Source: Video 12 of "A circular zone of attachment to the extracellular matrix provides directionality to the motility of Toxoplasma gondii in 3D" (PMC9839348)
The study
The authors film Toxoplasma gondii tachyzoites, single-celled parasites about 7 µm long, moving inside three-dimensional gels (Matrigel or fibrin). They map the forces the parasites exert on the gel and compare wild-type parasites with parasites lacking proteins thought to act in motility.

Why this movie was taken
It is the example of a parasite lacking TgMIC2, a surface adhesin thought to link the parasite to the material around it. The parasite is in Matrigel. Imaging is brightfield with a 60x objective, with no fluorescent marker, so grey levels show only optical contrast. There is a single panel on a black background. According to the methods, brightfield recordings were repeated stacks of 21 planes 1 µm apart, about 0.84 s per stack; whether the movie shows one plane or a projection is not stated. The printed clock (h:min:s) runs from 0:02:12.253 to 0:02:18.900, about 6.6 s. Some movie frames are repeats. Scale bar 5 µm.

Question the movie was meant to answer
How does a parasite without TgMIC2 move through the gel, and what path and body shape does it show as it moves?

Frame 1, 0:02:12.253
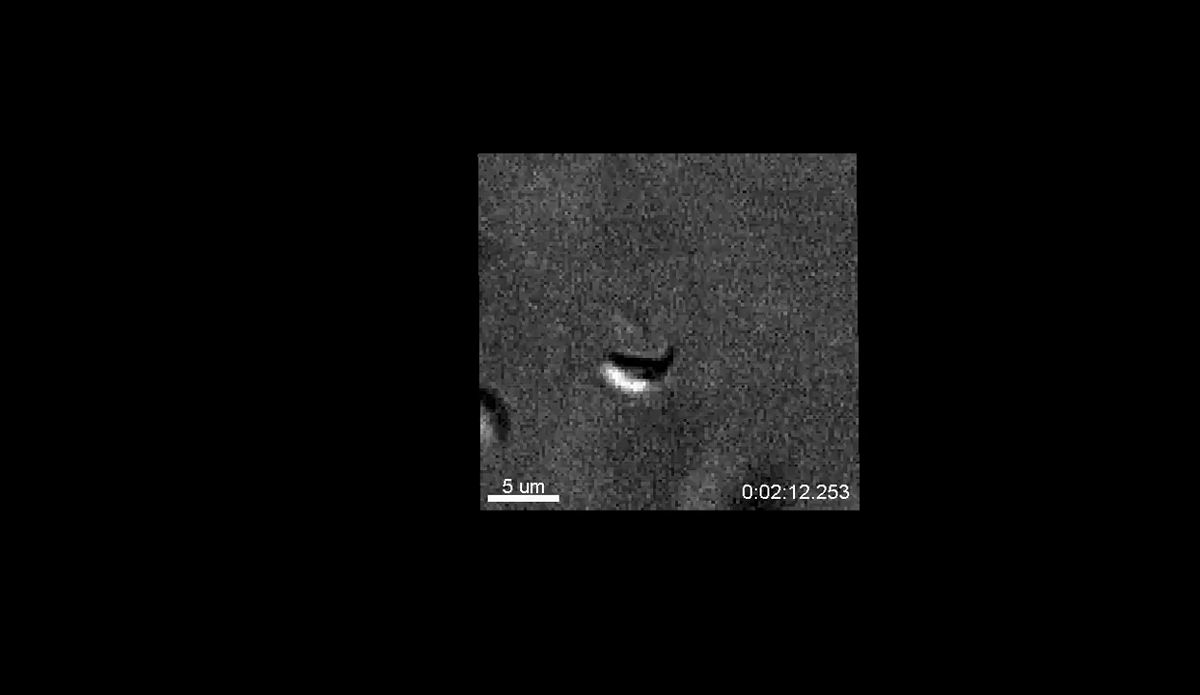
The cell here is a Toxoplasma tachyzoite, a crescent-shaped parasite that moves by gliding, without cilia or crawling protrusions. In the standard model, micronemes at its apical end secrete adhesins such as TgMIC2, which span the plasma membrane. Beneath that membrane, myosin A, anchored in the inner membrane complex, drives actin filaments rearward. Adhesins coupled to the actin and gripping the matrix turn that flow into forward thrust, while a corset of spiralling microtubules keeps the cell stiff and curved. In 3D gels, wild-type tachyzoites are known to follow corkscrew-like paths (PMC3906025). This parasite lacks TgMIC2, so the movie tests whether it can still gain traction in Matrigel, and whether its path and body shape change.

At the start the parasite lies as a bent crescent, spanning a little under 6 µm in view. That is shorter than a typical tachyzoite of about 7 µm, as expected of a cell measured straight across its bend, and it may also be tilted in depth. One end is blunt, while the other narrows and hooks sharply to one side; the hook could be the apical tip bending into a turn, but a still frame cannot establish polarity or motion. The paired light and dark flanks are refractive contrast, not compartments. A second curved body at the edge of the field is probably another parasite; it is shaded in the same direction, so how bright a flank looks depends on which way it faces.

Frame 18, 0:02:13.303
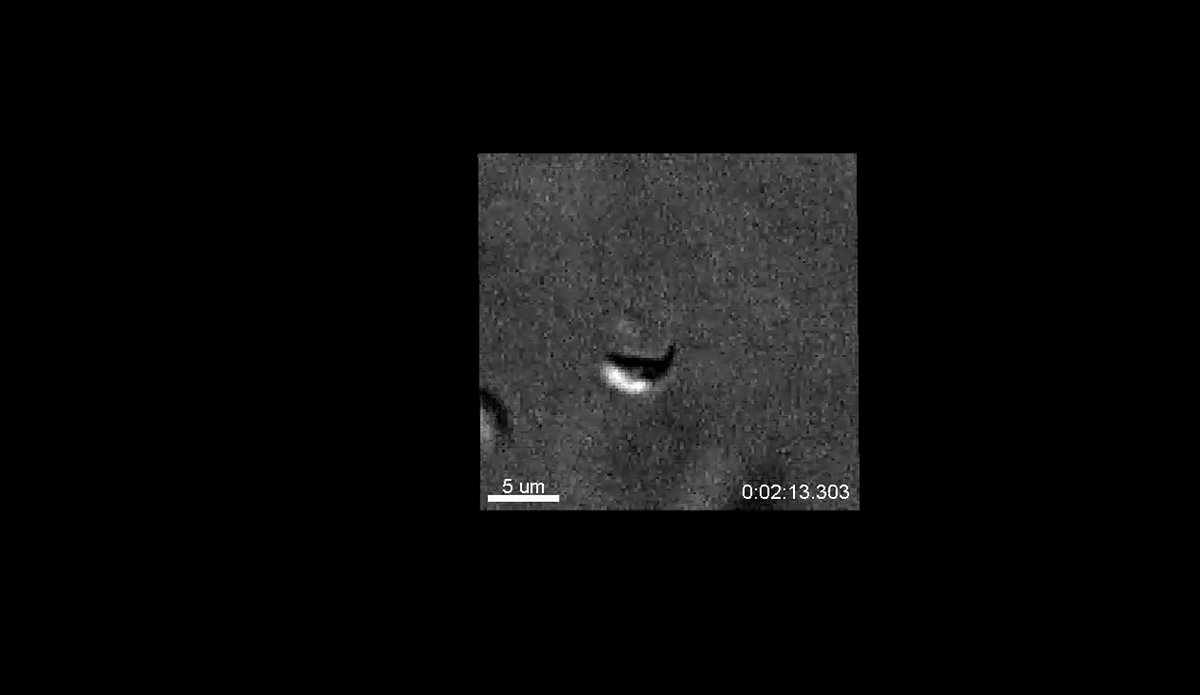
The parasite stays in place over this second: its blunt end, main curve and hooked end all hold position, and any change at the hook is smaller than this imaging can resolve, about 0.2 µm. Wild-type tachyzoites in Matrigel average about 0.6 µm/s and peak near 2 µm/s (PMC3906025), so a cell gliding at the average speed would have shown a clear shift by now. Wild-type parasites also pause, so the stall cannot be put down to the missing TgMIC2.

Parasites lacking MIC2 are known to start moving less often than wild-type cells in 3D (PMC5473411), so a slow start would fit the mutant, but one pause in one cell is not evidence for that. The hooked end shows no sign yet of probing or flexing, and there is no rear-first displacement. The neighbouring body at the field edge has not shifted either, so the gel is stable. Polarity and traction remain open.

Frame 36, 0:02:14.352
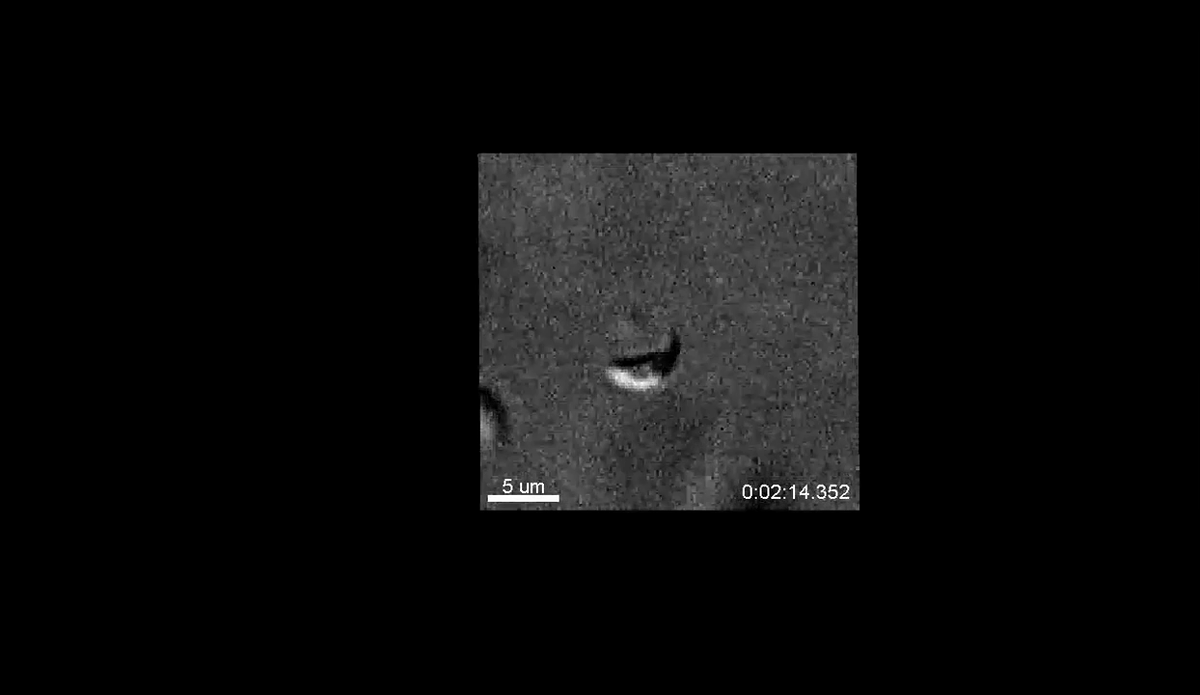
The parasite has now begun to move narrow end first. The hooked end reaches about 1 µm further into the gel, while the blunt end follows by only about 0.3-0.4 µm and the main body swings by roughly 15-20° toward the hook. The neighbouring parasite holds its position, so this is the cell's own movement. The leading narrow end strengthens the case that it is apical, and the swing of the body suggests the cell is being steered along its curve.

The body barely changes at first, then shifts between successive images, but repeated frames and slow stacks hide the true speed. Losing TgMIC2 therefore has not abolished displacement. Other secreted adhesins probably still couple actin flow to Matrigel, although one short step cannot show how firmly. The tip outpacing the rear could mean stretching or straightening, but rolling or tilting into focus would look similar. No clear constriction travels along the body, and no corkscrew turn is established yet.

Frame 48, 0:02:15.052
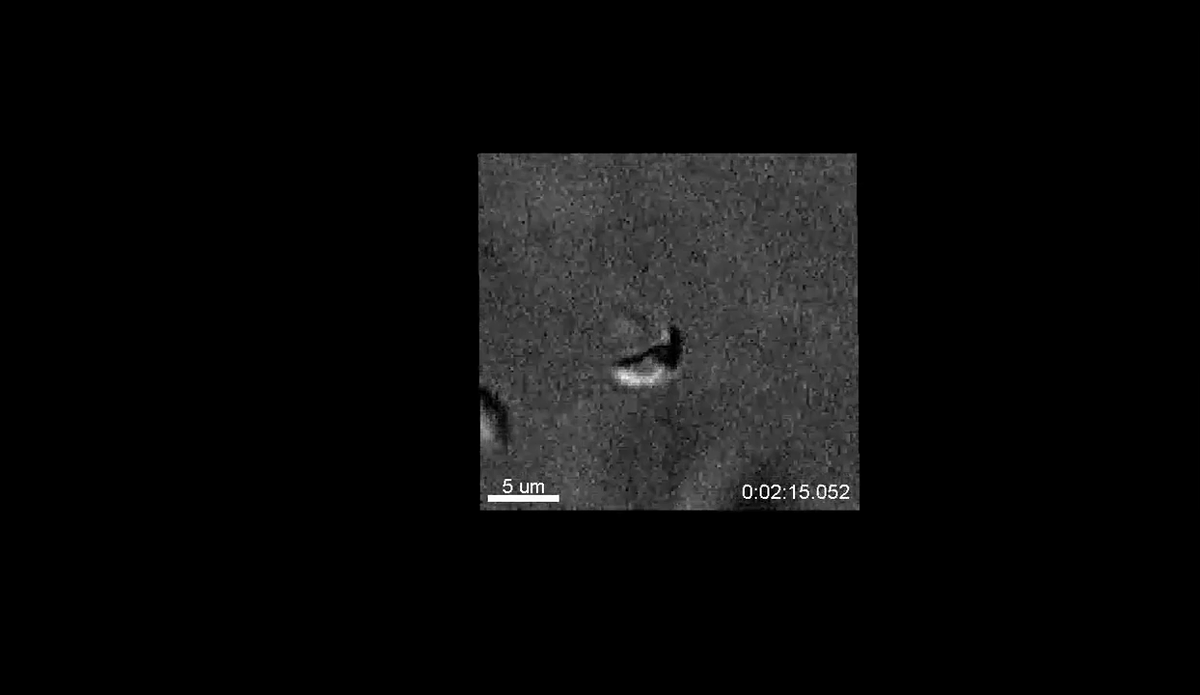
The parasite keeps gliding narrow end first, but now the rear is catching up. The blunt end is drawn forward by about 0.4 µm while the hooked tip gains only about 0.2 µm, the reverse of the previous step, when the tip outran the rear. The neighbouring parasite stays put. The whole cell is therefore being carried forward, not just flexing its tip, which means some grip on Matrigel persists without TgMIC2, probably through other surface adhesins still coupled to the actin flow.

The main body continues to swing toward the hook, by about another 10°, so it seems to be following its tip around a curve. The hook looks thicker and its inner side is now light. Because a flank's brightness here depends on which way it faces, the turn itself could produce that, so it does not show that the cell is rolling; a change of depth at the front is also possible. A lead-then-follow rhythm is possible, but coarse time sampling could mimic it. I see no clear constriction passing along the body.

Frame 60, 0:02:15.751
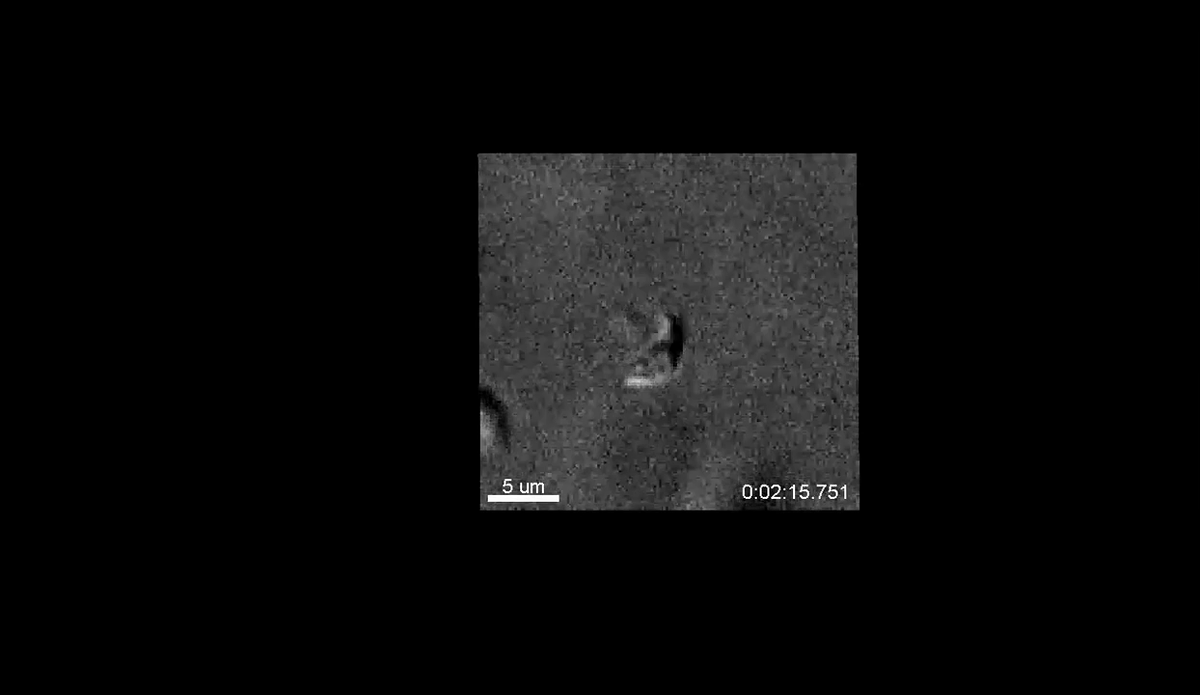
The parasite takes its largest step so far and appears to thread its body around a bend that stays fixed in the gel. The narrow end advances about 0.9 µm and the rear end is drawn toward the bend by a similar amount, while the outer edge of the turn hardly moves. The front arm lengthens as the rear arm shortens, leaving a nearly right-angled C. This fits rearward motor flow pulling the cell along its tip's path better than simple swinging or flexing, and shows useful thrust without TgMIC2. Because both ends advance similarly, a lead-then-follow rhythm now looks less likely.

The rear has lost its dark inner flank, so it has probably rolled or changed depth, as part of a 3D turn would require. A dark notch on the inside of the bend could be a local narrowing, but could equally be a fold or overlapping edge contrast; one image cannot establish a constriction.

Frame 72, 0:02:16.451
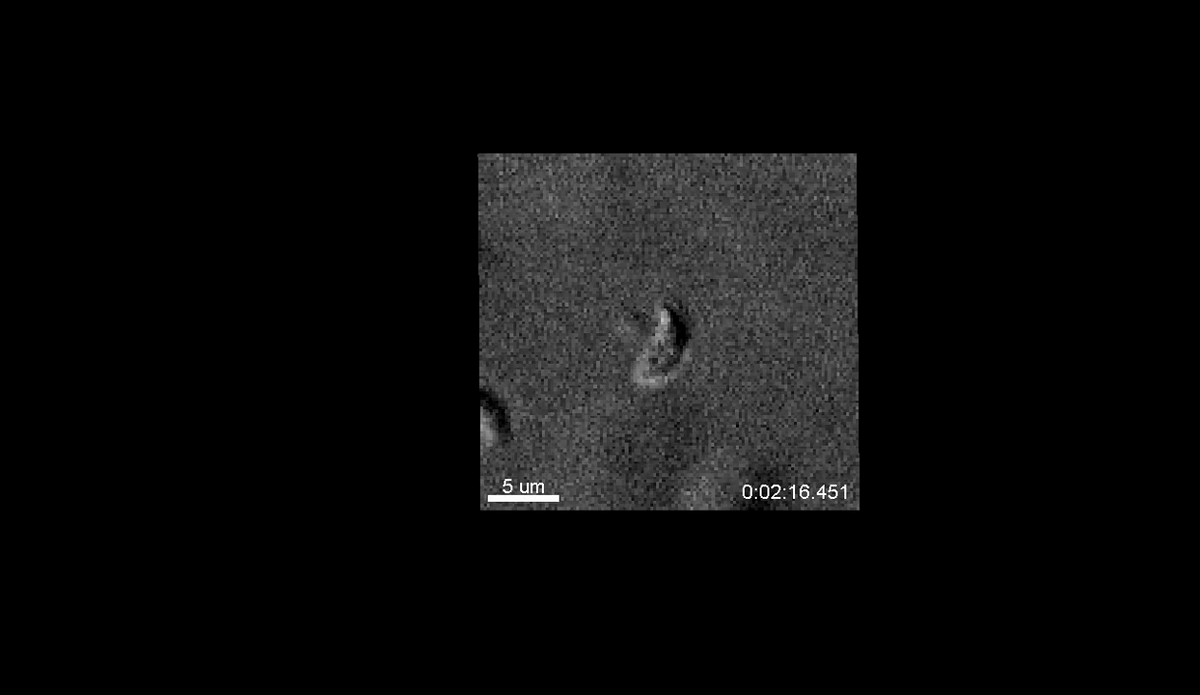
The parasite keeps gliding narrow end first, and its rear is now being drawn out of the bend so that the body aligns behind the tip. The tip gains roughly 0.7-1 µm and the rear follows by about 0.6 µm, while the neighbouring parasite holds still. The near right-angled C relaxes into a fuller, shallower crescent. Without TgMIC2, the cell has therefore sustained thrust over several steps, probably through other adhesins coupled to actin flow.

The outer side of the turn now shifts outward by about 0.4 µm, so the body is no longer simply threading through a bend fixed in the gel; the cell is also opening, swinging or rolling. The light inner flank runs almost the whole length, as expected simply from more of that flank facing the same way after the turn. The broader look of the rear would fit a roll or a depth change, but neither is established.

The inner notch is gone from its former place. It was therefore not a lasting constriction held at one point in the gel, though a brief narrowing or a fold both remain possible.

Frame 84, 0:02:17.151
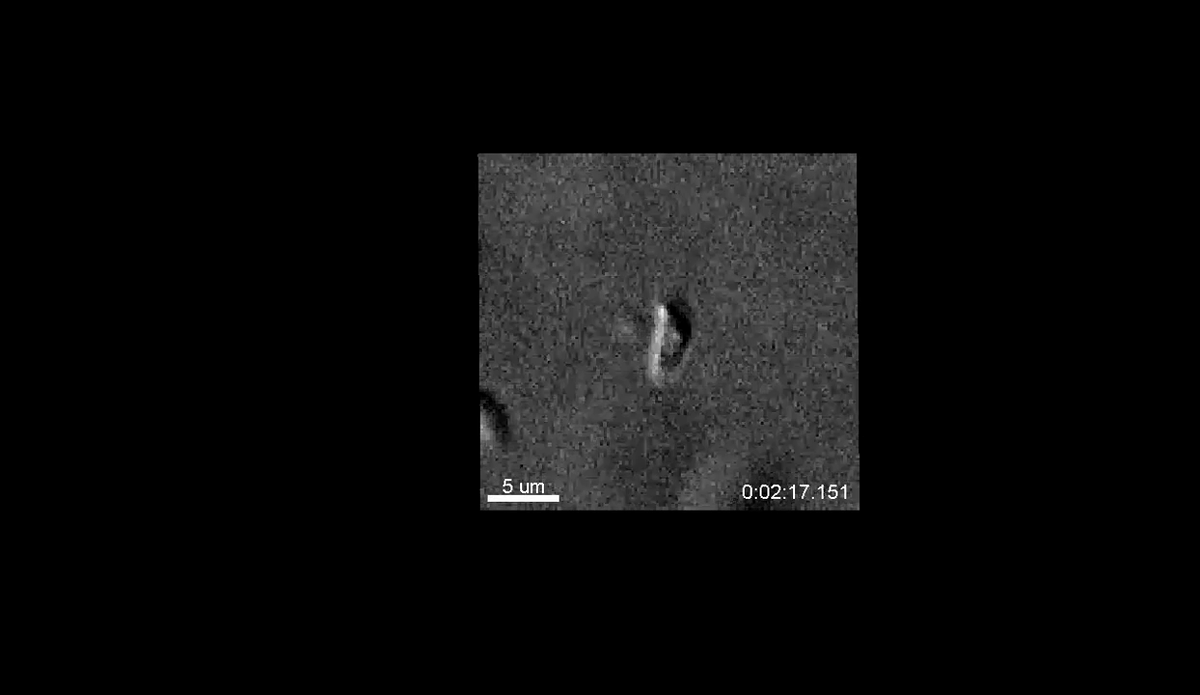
The parasite straightens behind its leading end. Its broad, pale rear swings in by just under 1 µm to line up with the rest of the body, while the leading end moves on by only about 0.5 µm and the convex side hardly shifts. The hook disappears, leaving a compact half-moon with one nearly straight flank. The neighbouring parasite stays still, so the cell itself is reorienting. A rear that falls into line behind the tip is what forward thrust around a bend should produce, probably still through adhesins other than TgMIC2.

Rolling about the long axis may contribute: a stiff, curved cell seems to straighten when its curve turns toward the viewer. The corkscrew path known from wild-type cells would include such a roll, but bending relaxation or tilt could look similar, and no full helical turn is visible.

Although its contrast has changed, the leading end can still be followed by position: it lies about half a micron ahead of where the tip was, several microns from the other end. It is therefore the same end that has led since the start, and probably the apical one. No constriction is resolved; image smoothing makes the fine internal texture unreliable.

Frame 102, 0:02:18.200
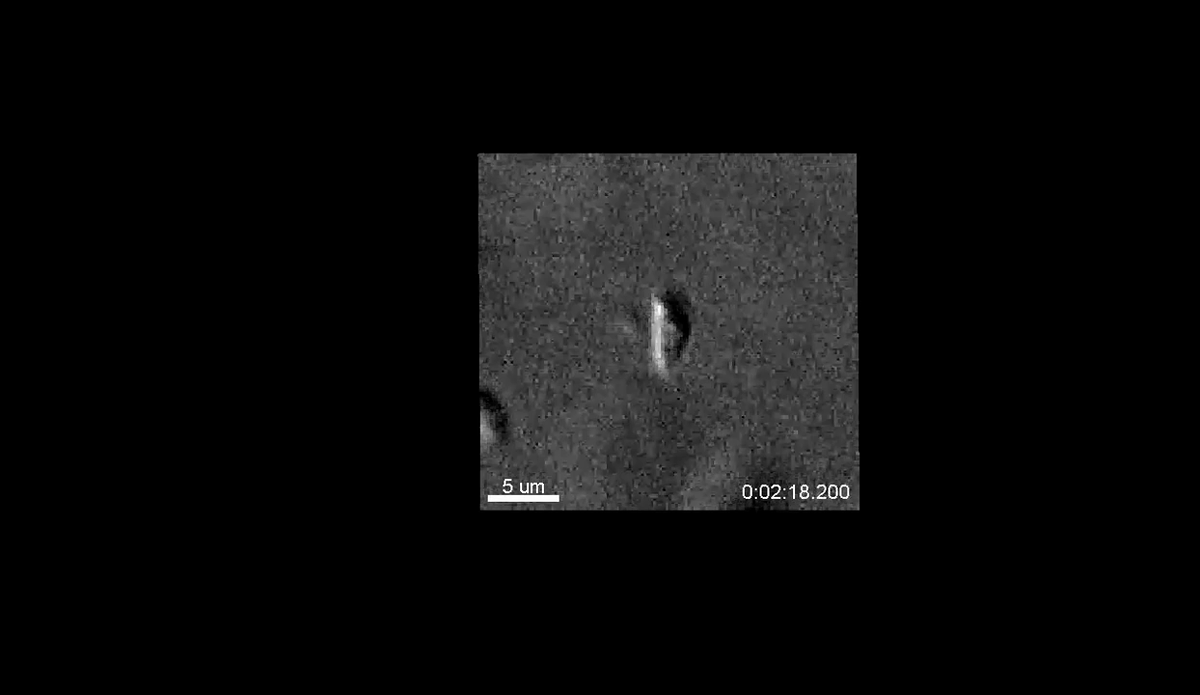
The parasite is gliding again along its long axis: the end capped by the dark flank advances by about 0.6 µm and the pale opposite end is drawn forward by a similar amount. Visible length hardly changes, so this is whole-cell translation rather than stretching, while the neighbouring parasite stays put. Without TgMIC2, thrust therefore continues once the body has lined up, probably through other adhesins still linking actin flow to Matrigel. The step appears at once between stationary images, but slow stack sampling could produce that stop-start look.

The long axis also rotates by just under 10°, and the trailing end now looks narrower and fades out as the dark patch inside it weakens. Rolling or tilting in depth would explain this, as would a tapered end leaving focus; a complete corkscrew turn is still not shown. The leading end is the same one that first advanced as the narrow hook, so it is probably apical. I see no constriction passing along the body.

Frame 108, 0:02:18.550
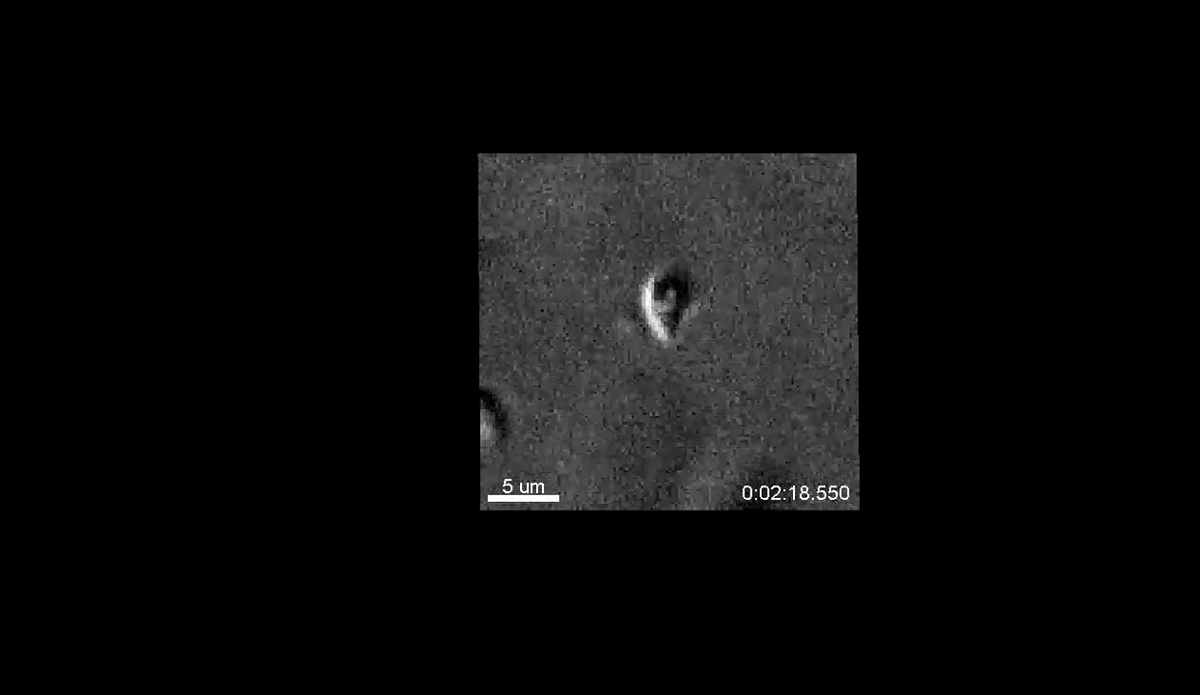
The parasite makes its largest step so far, gliding along its long axis with the dark-capped end still leading. That end advances by about 1.5 µm and the trailing end is drawn in by about 2.2 µm, while the neighbouring parasite stays put. The body centre moves about 1.7 µm within one image interval, roughly 2-2.4 µm/s. That is close to the peak speeds reported for wild-type tachyzoites in Matrigel (PMC3906025), so loss of TgMIC2 does not preclude a fast burst, in line with reports that MIC2-null cells keep their maximum speed once moving (PMC5473411). Remaining adhesins probably supply the grip.

The light flank, nearly straight before, now bows outward, and the cell looks shorter and broader, with a wide front. A stiff crescent rolling about its long axis could turn its curve this way, as on a corkscrew-like path, although tilt or bending would look similar and no full turn is visible. The apparent shortening is probably tilt in depth. The rear looks narrow, but continued forward travel argues against reading it as the apical tip. No constriction is resolved.

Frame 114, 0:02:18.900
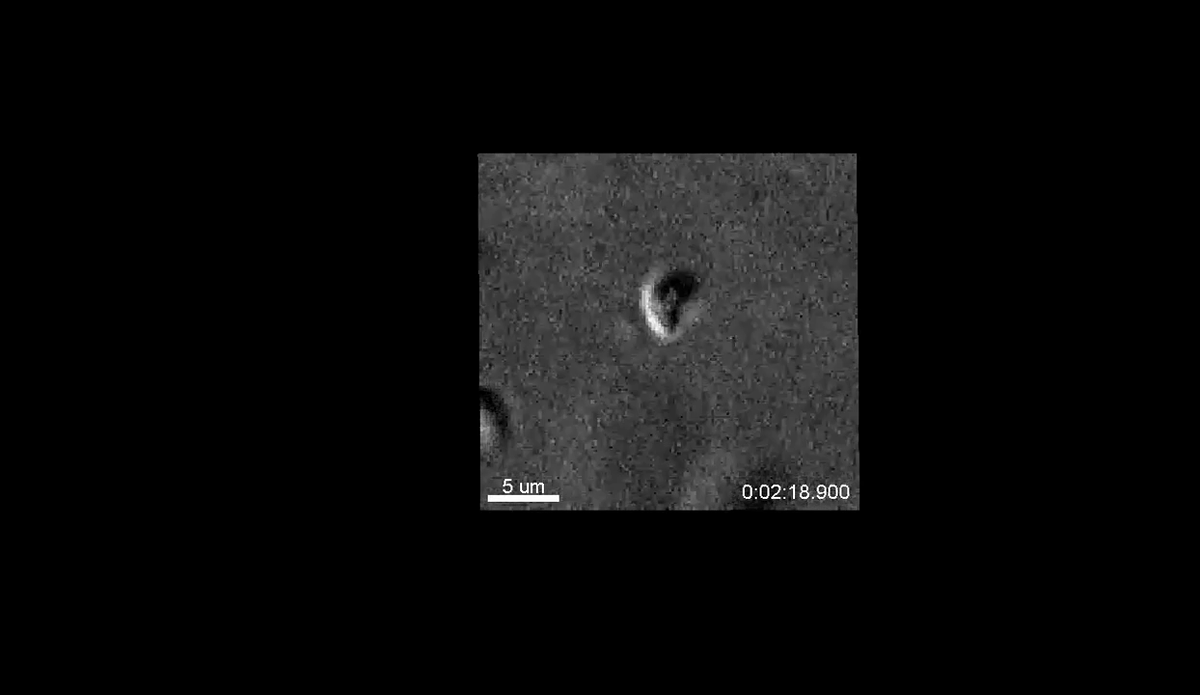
The parasite makes little forward progress now, but its front appears to turn toward one side. The dark-capped leading end reaches about 0.4 µm further sideways, while the light convex flank holds and the rear shifts by no more than about 0.3 µm. The burst of the previous step has therefore not visibly continued, although only 0.35 s separates these images. With the convex flank bowed and the opposite side indented beneath the front, the cell looks like a short crescent again, as expected of a stiff, curved cell seen after a roll or tilt. The indentation is on one side only, so it is not evidence of a constriction. The rear looks rounder than it did, so its narrowness was not a lasting feature.

Without TgMIC2, this parasite still glided and turned, and may have rolled, with other adhesins the likely source of grip. No complete corkscrew turn was shown, and one cell cannot show how often motility succeeds.

